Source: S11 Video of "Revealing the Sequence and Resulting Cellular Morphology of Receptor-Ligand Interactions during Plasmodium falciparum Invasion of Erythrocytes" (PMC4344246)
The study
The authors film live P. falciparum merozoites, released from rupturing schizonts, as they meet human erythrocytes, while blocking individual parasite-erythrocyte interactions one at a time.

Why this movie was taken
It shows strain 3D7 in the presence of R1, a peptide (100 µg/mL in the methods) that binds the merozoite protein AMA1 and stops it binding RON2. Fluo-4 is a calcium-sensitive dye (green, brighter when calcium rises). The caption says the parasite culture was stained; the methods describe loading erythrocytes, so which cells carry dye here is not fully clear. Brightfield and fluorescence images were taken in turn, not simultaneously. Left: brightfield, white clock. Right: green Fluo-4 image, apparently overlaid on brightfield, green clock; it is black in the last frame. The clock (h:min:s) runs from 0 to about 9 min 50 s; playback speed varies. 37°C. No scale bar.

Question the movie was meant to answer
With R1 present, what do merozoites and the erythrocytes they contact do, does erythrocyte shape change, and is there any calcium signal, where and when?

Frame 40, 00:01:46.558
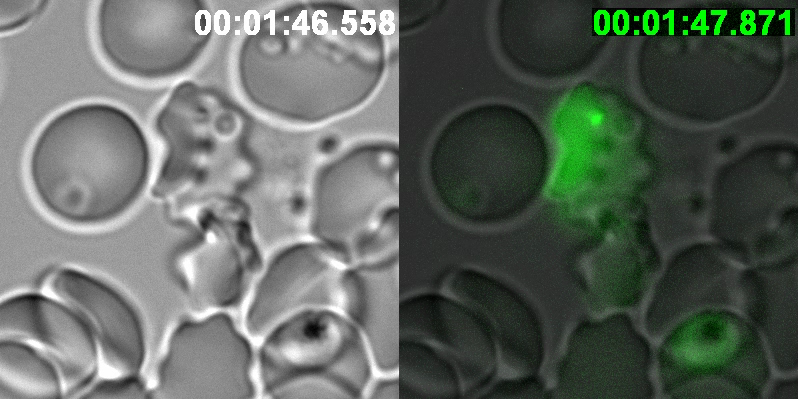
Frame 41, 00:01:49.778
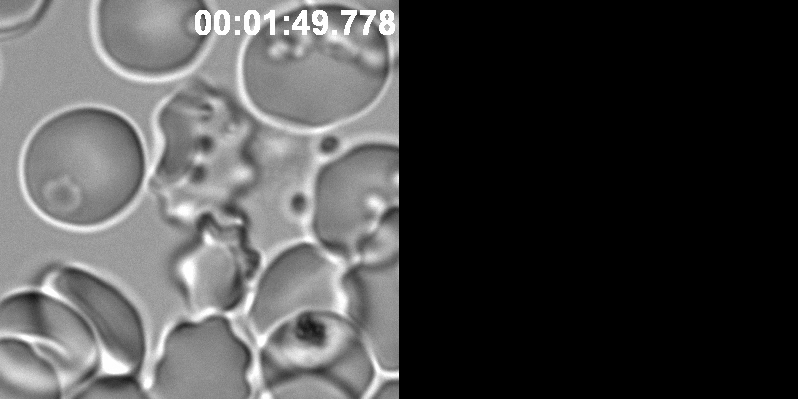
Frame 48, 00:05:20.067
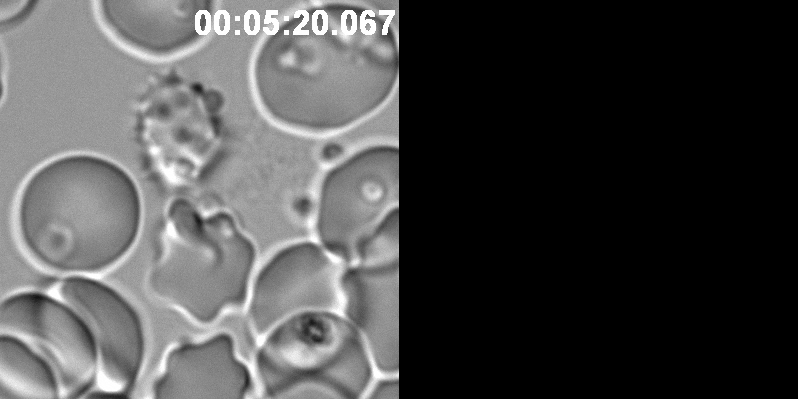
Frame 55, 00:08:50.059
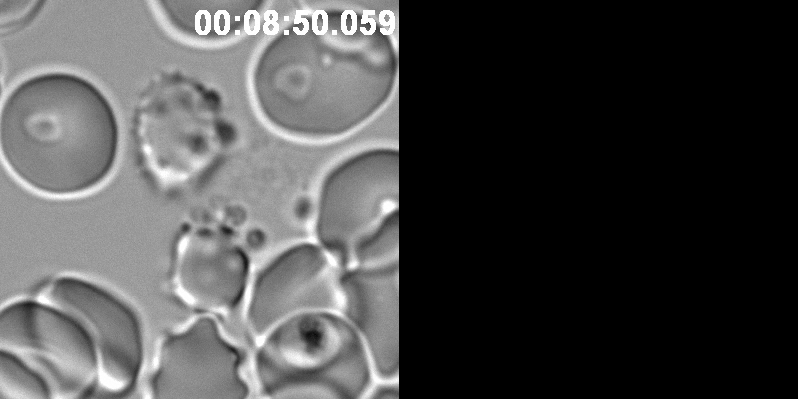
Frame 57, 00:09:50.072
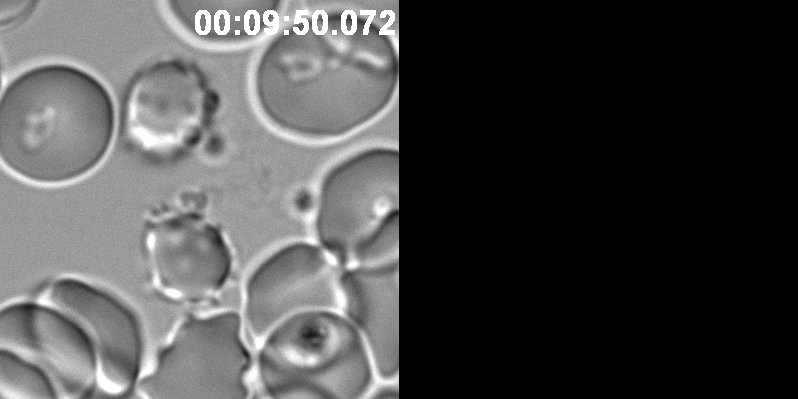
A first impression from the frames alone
A small ring-like body becomes visible in or over the far erythrocyte from about 2:20: possible entry despite R1. Seen: a small refractile spot at 2:20, then a compact ring-like body from about 3:20 to 6:20, lies within the outline of this cell, which stays smooth. It is not evident at 1:43-1:50. It is separate from the two dark merozoites beside the cell. The notes looked for new rings only in the two responding hosts. Inference: it could be a merozoite that entered or became enclosed while R1 was present, without the echinocytosis seen elsewhere. More ordinary explanations are a merozoite resting on the upper or lower face, or an older ring brought into view by the focus shift or host movement. Bright out-of-focus bodies near this cell in the first minute favour a merozoite on its face. A true entry would mean incomplete R1 inhibition and no visible spiking.

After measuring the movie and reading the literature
A free parasite rests on a red cell
The small ring-like spot on one red cell is most likely a released malaria parasite that drifted onto the cell's face and stayed there, slightly out of focus, rather than one that got inside despite the blocking peptide.

What cannot be tested comes first. Deciding whether this one body is inside or outside needs a z-stack or a membrane dye, and there is neither. Half a minute, 1:50-2:20, was not filmed, and fluorescence ends at 1:47.

Merozoites released under R1, which stops AMA1 binding RON2, should contact and deform red cells but not enter. The first reader saw a ring-like body within one smooth cell from 2:20 and asked whether one had entered.

The body is real: present in 11 of 11 frames from 2:20 to 7:20, with a body there to 9:50, about 1 um across. But it was not absent at 1:43-1:50. A bright body lies outside the cell at 1:35-1:41, and one is on its face in all three frames from 1:44 to 1:50. Continuity is inferred, because free bodies move far between frames.

The ring look is weak evidence. The body is a disc at 2:20, ring-like until about 6:20, and a disc again afterwards. A free merozoite in the same movie looks ring-like too, and others crossed this face earlier and left. Real older rings in two neighbouring cells are broad, amoeboid and visible from frame 1.

The visible arc of the rim stays smooth: 0.30-0.55 px roughness, against 0.84-1.41 on a spiked host. The body moves a median 7 px per 30 s, more than a rim-attached merozoite (about 2) but far less than drifting ones, so it is probably loosely held. No calcium rise accompanied its arrival.

In untreated S1, all 8 measurements of apparent internal parasites were dim, while 3 of 5 face-resting points were bright. Against my reading, 2 of 5 were not clearly bright, and one merozoite during entry was bright and ring-like. In RON2-peptide S10, a disc wandered on a face for over a minute and then lay at the rim.

Untreated 3D7 needs about 20 s from contact to internalisation, so the unfilmed gap could hold an entry. Spiking follows after 34 s on average, and none appeared in 7.5 min; whether that rule holds under R1 is unknown.

The paper counts 0 invasions in 12 R1 ruptures and about 40% of contacts without deformation. R1 leaves attachment intact in tweezer work. The sound reading is an ordinary merozoite resting on a cell, about 90%; entry and partial wrapping share about 8%. Nothing biologically new remains.

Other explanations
A. Entry without spiking, about 4%. For: body persists inside the outline; 3D7 pre-invasion 9.2 s plus internalisation 10.7 s (S1 Table) fits in the unfilmed 30 s; one entering S1 merozoite looked bright and ring-like. Against: a face body precedes the gap; later it is a bright disc, unlike the dim internal parasites in S1; no spiking in 7.5 min although 3D7 mean time to echinocytosis is 34.0 s, SD 19.1. That last point is from untreated parasites.
B. Stalled or partly wrapped merozoite, about 4%. For: restrained motion; the paper says some RON2-peptide merozoites embed; one such stuck S10 merozoite is visible. Against: that S10 cell is strongly folded, while no dimple is seen here at any sampled time; the body moves more than the rim-attached control.
C. Older ring brought into focus, under 1%. Two neighbouring cells hold real rings, broad, amoeboid and present from frame 1 (left ring contrast 40-52); the far cell shows none in 1-6 or 20-37.
D. Debris of merozoite size, about 1%; not formally excluded.
E. Noise or compression, rejected: 11 of 11 frames, contrast 33-102.

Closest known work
PMC4344246 (opened, source; nearest): same preparation, reports contacts without deformation and 0 of 12 ruptures with invasion under R1. It also says a few RON2-peptide and AMA1-knockdown merozoites penetrated without becoming rings. This body is not described; nothing of biological substance is left as new.
PMC11449297 (opened, passages): R1 raised detachment force (33 versus 24 pN) and did not reduce attachment frequency. Same: attachment without entry. Differs: cells pulled with tweezers.
PMC13212327 (opened, passages; review): merozoites glide, citing Yahata 2021, which I did not open. Directed gliding is not shown here.
PMC3380929, PMC4208761 (search entries only): AMA1-RON2 and R1 binding.

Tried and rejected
First rim measure failed its control: the round left cell read 4-13 px because the trace jumped to other edges. Replaced by a constrained trace in a check, which separated spiked (0.84-1.41) from round (0.11-0.25); the far cell is slightly rougher than the round one (0.24-0.68), partly because the arc has a corner. Tracking the upper rim merozoite by darkest point failed; the lower one was used. Some profile centres in a check overflowed and were remeasured in a check. Diffusion values (0.6 versus 107 px2/s) are descriptive only, since the fast track may join different bodies. S1 points were placed by hand. Whether the body is above or below the cell could not be decided.

